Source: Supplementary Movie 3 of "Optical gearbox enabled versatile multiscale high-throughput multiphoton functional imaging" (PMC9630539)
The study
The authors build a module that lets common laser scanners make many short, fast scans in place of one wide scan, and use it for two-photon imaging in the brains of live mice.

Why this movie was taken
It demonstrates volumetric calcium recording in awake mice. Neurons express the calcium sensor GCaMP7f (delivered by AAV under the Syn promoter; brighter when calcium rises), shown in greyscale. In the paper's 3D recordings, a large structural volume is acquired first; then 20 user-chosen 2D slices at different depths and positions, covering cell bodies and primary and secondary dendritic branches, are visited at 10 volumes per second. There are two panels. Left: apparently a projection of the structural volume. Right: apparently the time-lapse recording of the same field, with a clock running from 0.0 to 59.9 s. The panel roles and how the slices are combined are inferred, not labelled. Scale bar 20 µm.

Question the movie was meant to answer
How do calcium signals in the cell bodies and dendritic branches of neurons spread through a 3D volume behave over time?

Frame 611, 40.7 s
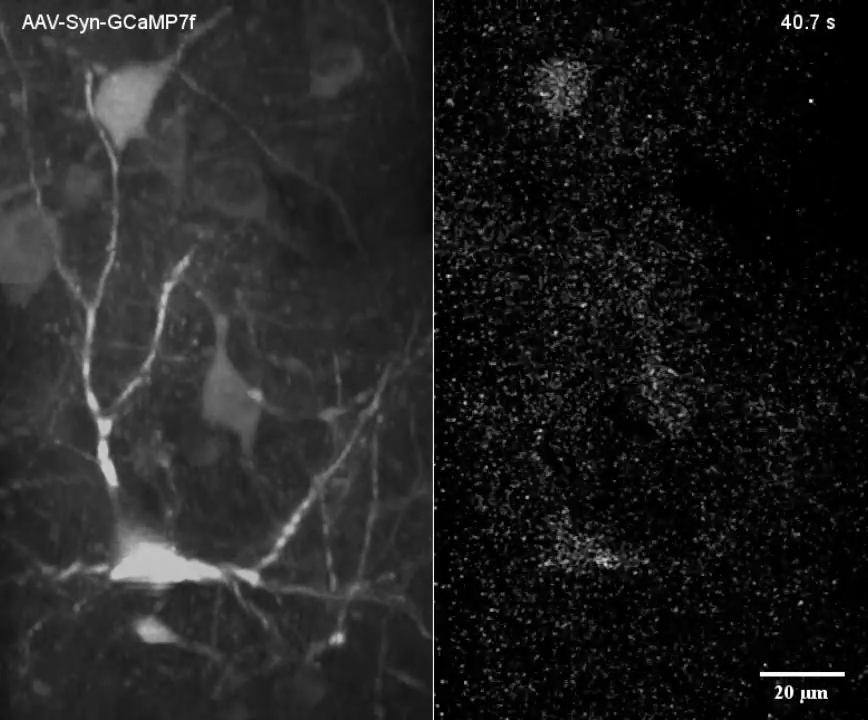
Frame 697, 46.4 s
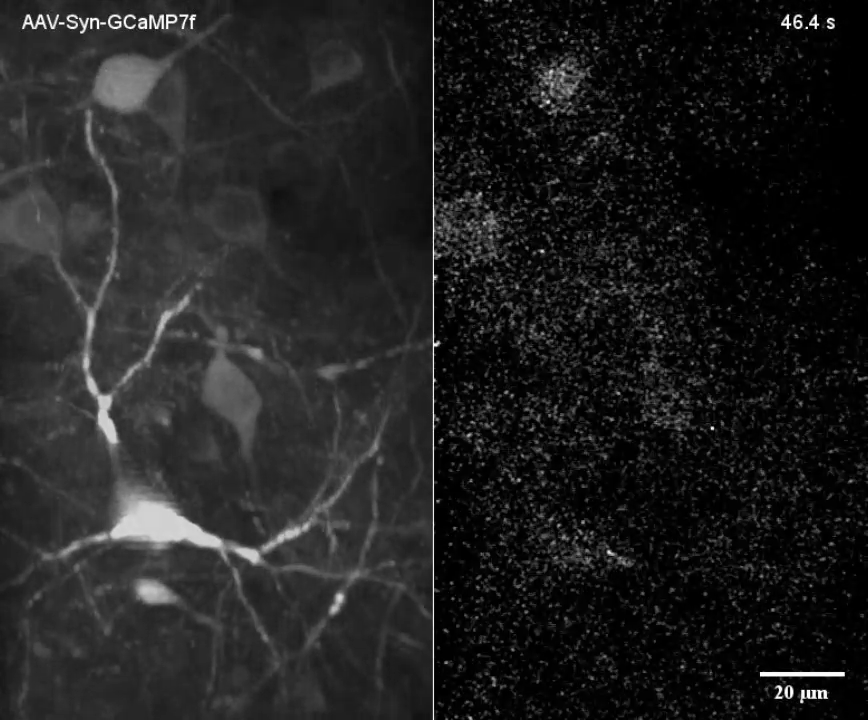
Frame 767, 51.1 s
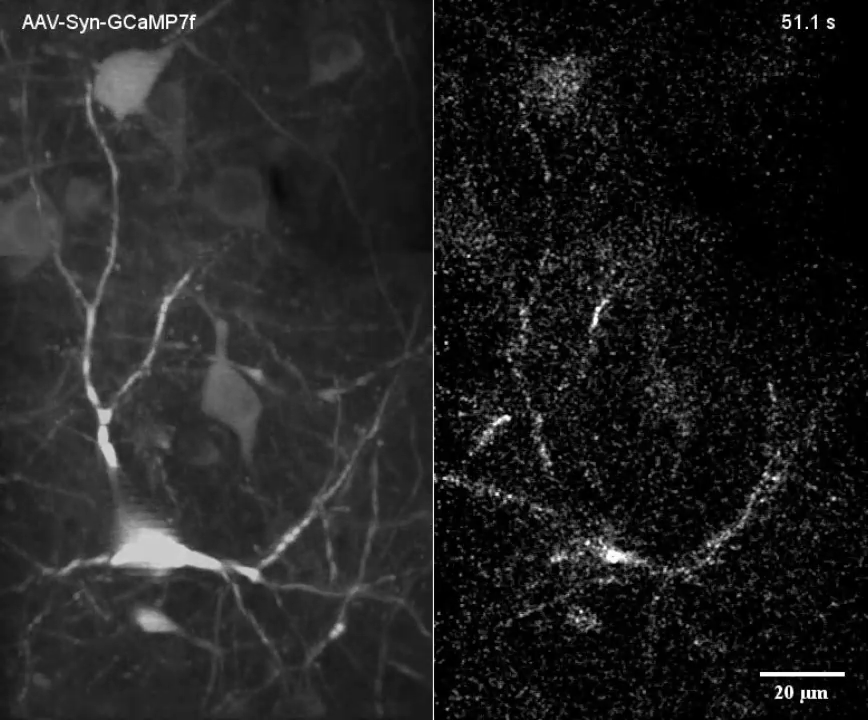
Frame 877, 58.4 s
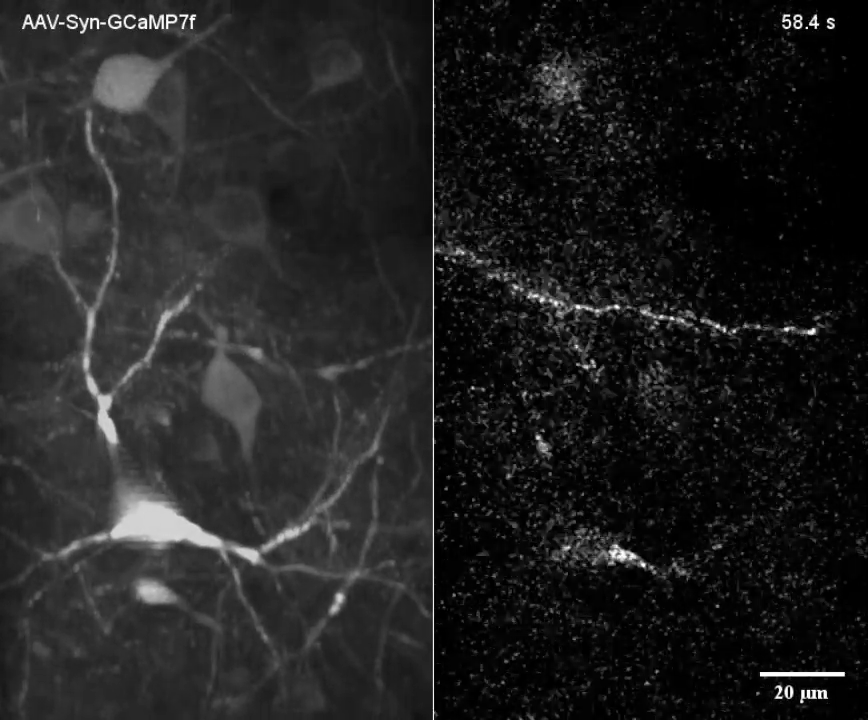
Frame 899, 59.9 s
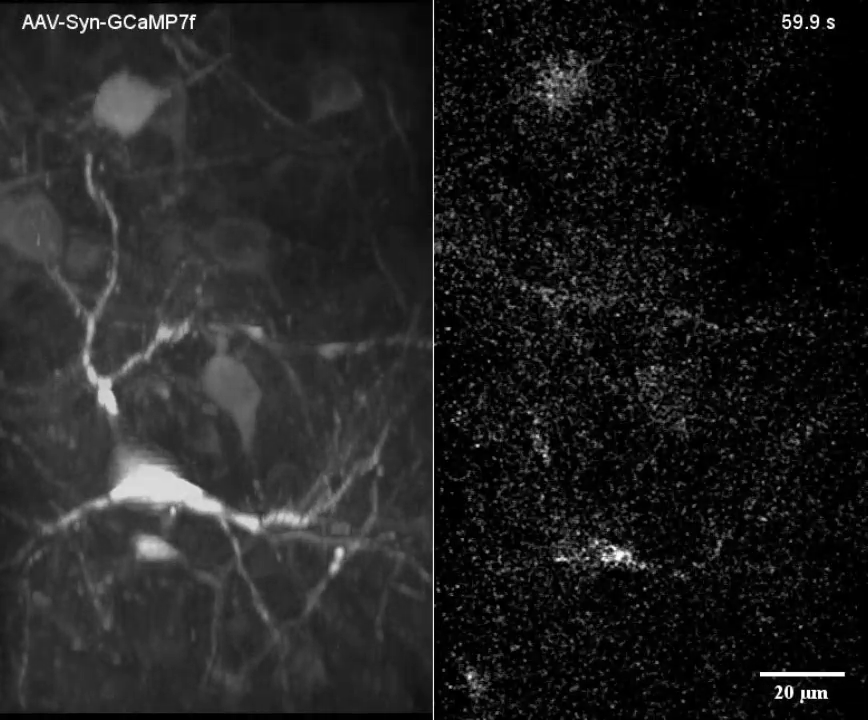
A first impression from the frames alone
A patch near the oblique dendrite's tip brightens just before the second cell-wide rise. Frames and notes: a patch at the oblique tip brightens at about 50.0-50.3 s, and soma, trunk and other dendrites start at about 50.4-50.6 s; at 51.1 s the oblique tip is still conspicuous while the trunk base is dim. Inference: a local dendritic event may have preceded, and perhaps helped trigger, somatic firing. The lead is only a few volumes at 10 per second, and another cell's neurite could cross at that point.

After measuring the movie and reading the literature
Early flash mostly lies beside the dendrite
In one event a spot lights up about 0.7 s before a neuron's calcium rise, but most of it lies beside that neuron's branch and it stayed quiet in the neuron's larger event, so it is more likely another cell overlapping in the projection than a branch-tip trigger, although its lower edge does touch the branch.

Two needed tests cannot be run: no single-depth slices are available to separate overlapping structures, and no other recording shows this cell. Everything here rests on one event.

The first reader saw a patch at the tip of the strong neuron's oblique dendrite brighten just before the second cell-wide calcium rise, and suggested a local event that helped trigger firing. The brightening is real. It begins at 50.0 s, peaks at 50.3 s at about four times baseline, and far exceeds any of 28 quiet control blocks. Its lead over the soma, about 0.7 s, is too long to come from the order of slices within a 0.1 s volume.

Its assignment to the dendrite is doubtful. The brightest part lies about 8 µm from the branch, and its lower part is centred 1-3 µm to one side. Of 13 shaft segments, 11 do not exceed the control range during the early frames, and the early picture does not resemble the dendrite's shape, which emerges only at about 50.7 s and dominates by 51.5 s. In the one other cell-wide event, which was larger, the patch stayed quiet while the dendrite was strongly active; over the movie its correlation with the distal dendrite and soma is zero.

Some measurements point the other way. Two of 13 segments, where the patch meets the shaft, do rise early, and brief weak rises appear just below at 50.4 s. A region on the shaft there starts at 50.16 s. These may be overlap from the patch, but without depth data I cannot show that. Soma and mid-dendrite start within one kept frame of each other, so their fine order is unresolved, and in the first event the order depends on the criterion used.

The patch's identity is untested. It looks rounded, as another cell's edge might, but no clean ring or distinct bright body is seen. A neurite active with a different neuron at 22 s runs along its right side, yet explains little of the whole patch. Whether the patch influenced the strong neuron is also untested.

The paper already says secondary branches sometimes preceded the soma; its traces stop at about 40 s and its region on this branch excludes the patch. In published soma-and-dendrite imaging most dendritic transients coincide with global events, and contamination from neighbouring cells is a known pitfall. The likeliest account is misassignment in a projection, about 83%. Interest is low.

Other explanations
(1) Local event on the oblique dendrite itself, before the soma: about 8%. For: 2 of 13 shaft segments rise early, with brief rises below at 50.4 s. Against: most of the signal is off axis, the dendrite template coefficient in 751-757 is -0.033 (null SD 0.014; 0.119 by 761-763, 0.557 by 771-779), and the far shaft is flat. 
(2) Hidden side branch of the same neuron at another depth: about 8%. For: the patch touches the shaft and no depth data exist. Against: silent in the larger first event. 
(3) Noise, motion or display artefact: below 1%; five consecutive kept frames far above null, neighbours unchanged. 
(4) Slice timing: cannot produce a lead of about 0.7 s, since all 20 slices are visited in one 0.1 s volume; it could change the 0.1 s orderings of shaft and soma. 
(5) Drive from the patch's cell onto the strong neuron, compatible with the best explanation: untestable from one pairing. Two left-hand neurites also start early (50.3 and 50.6 s); they are probably another cell's, since in the first event their half-rise is at about 10.7-10.8 s against 8.4 s for the soma, but the upper one reaches threshold at 8.7 s and their parent cell was not traced.

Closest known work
PMC9630539 (source, opened): nearest; same recording, and already says secondary branches can precede the soma; differs in plotting only about the first 40 s and not this patch. PMC6821494 (opened, passages): soma with contiguous dendrite in mouse motor cortex; most dendritic transients coincide with global events and others are rare; the same question, many events. PMC5823956 (opened, passages): FISSA; neighbouring neurites and overlapping somata contaminate ROIs; same pitfall, as a correction method. PMC6974354 (opened, only Methods and reference passages returned; abstract): layer 5 tuft, trunk and soma highly coupled. What is left as new: nothing beyond one unassigned patch.

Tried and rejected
Repeated frames or clock jumps: none. Noise: rejected. Tip-first in the first event: soma and oblique mid start at 6.7 s, trunk base at 6.5 s and oblique distal at 7.1 s, so no tip lead; half-rise times instead put mid and distal (7.3, 8.0 s) before the soma (8.4 s), so the order depends on the criterion. Clean ring-shaped soma: not found. Crossing neurite as the full explanation: rejected, R2 0.01. My earlier statement that the adjacent dendrite did not rise at all was too broad: small distal and mid ROIs missed the overlap at y 280-300, found by the segment test.

